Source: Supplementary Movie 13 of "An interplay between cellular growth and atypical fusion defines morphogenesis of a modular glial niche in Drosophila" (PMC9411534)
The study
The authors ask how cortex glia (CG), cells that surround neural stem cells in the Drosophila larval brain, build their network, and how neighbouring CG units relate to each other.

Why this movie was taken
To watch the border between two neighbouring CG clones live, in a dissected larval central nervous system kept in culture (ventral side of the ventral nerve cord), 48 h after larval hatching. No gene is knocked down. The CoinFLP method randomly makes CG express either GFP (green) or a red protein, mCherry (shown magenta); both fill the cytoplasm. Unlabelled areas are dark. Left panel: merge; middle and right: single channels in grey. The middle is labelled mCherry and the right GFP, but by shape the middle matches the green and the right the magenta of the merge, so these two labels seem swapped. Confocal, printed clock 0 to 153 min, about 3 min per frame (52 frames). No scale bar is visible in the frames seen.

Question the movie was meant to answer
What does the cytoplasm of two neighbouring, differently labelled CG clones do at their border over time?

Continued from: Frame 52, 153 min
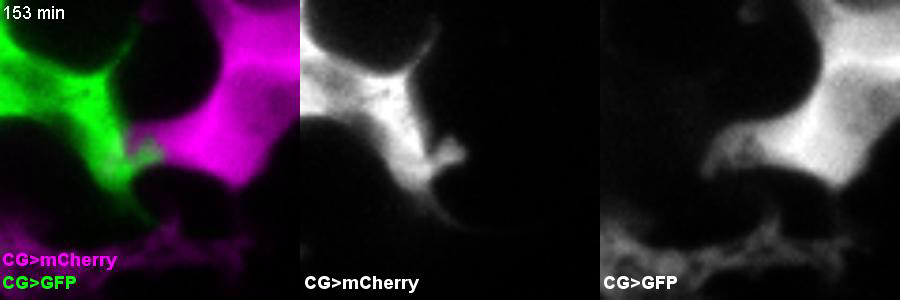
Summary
Cortex glia wrap neural stem cells and their progeny in thin sheets, forming a meshwork of chambers. Here two neighbouring clones, one filled with GFP and one with mCherry, meet between several chambers. Both keep their main bodies throughout, but their contact is remodelled within the 3-min frame interval.

At 0 min an mCherry knob sits in a matching GFP gap, and by 12 min a neck joins it to its clone. The GFP finger sinks into the mCherry arm by 21 min and withdraws to a stub by 27 min, leaving no visible GFP behind. The clones hook around each other at 42 min. Further cycles follow, including a GFP knob enclosed by mCherry at 84 min, a deep finger at 120 min, beads at 129 min, a reconnected strand at 132 min, and a short stalk at 153 min.

Actin-driven protrusion with membrane infolding probably explains this, although neither actin nor membrane is labelled. Focus drift probably accounts for part of the widening and narrowing of the bodies, and for some apparent losses of the finger, as at 12 min when a blurred GFP trace still follows the arm.

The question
The cytoplasm of both clones moves across the original border inside changing, reciprocal processes, but bulk mixing is not seen. The movie answers this partly. It clearly shows dynamic interlocking: one marker fills a gap in the other at 0, 42 and 84 min, and vacated parts of the mCherry arm keep no visible GFP at 27, 108 and 135 min. Away from the border, GFP in the mCherry body stays at background from 0 to 153 min, below 1% of its level in its own clone, and mCherry in the GFP body does not rise. This is not a general inability to see sharing: in another border movie of the study (Supplementary Movie 14), one territory carries both markers strongly from the first frame.

Local overlap, as at 72 and 117 min, could be stacked processes or limited mixing, which one optical plane cannot separate. Small, brief or restricted exchange therefore remains possible, and one border cannot speak for other CG pairs.

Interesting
First, the clones repeatedly insert processes into each other at the same contact (21, 42, 84 and 120 min). This could be a stable adhesion site, or attempts at fusion: in fly myoblasts, invasive actin protrusions precede fusion, but there they come from one partner only [PMC4546610], whereas here both clones invade. The recurrence is clear; its purpose is a guess. Imaging actin and membrane markers, then blocking Arp2/3 in one clone, would test this.

Second, the GFP finger appears as beads at 9 and 129 min, yet is continuous again at 15 and 132 min. Its neck may thin reversibly, or simply leave the plane; the blurred GFP along the arm at 3–12 min favours the second for the early beads. I am moderately confident that it is not severed. Fast volumetric imaging, or photobleaching the outer bead and watching for refilling from the cell body, would test continuity.

Third, a fine GFP process follows the lower chamber, faintly visible at 0 min and clear at 129 min, so both clones may line one chamber. It could be a sheet edge seen in section. I am fairly unsure; 3D membrane imaging with a stem-cell marker, or electron microscopy, would show whether they share a lineage.

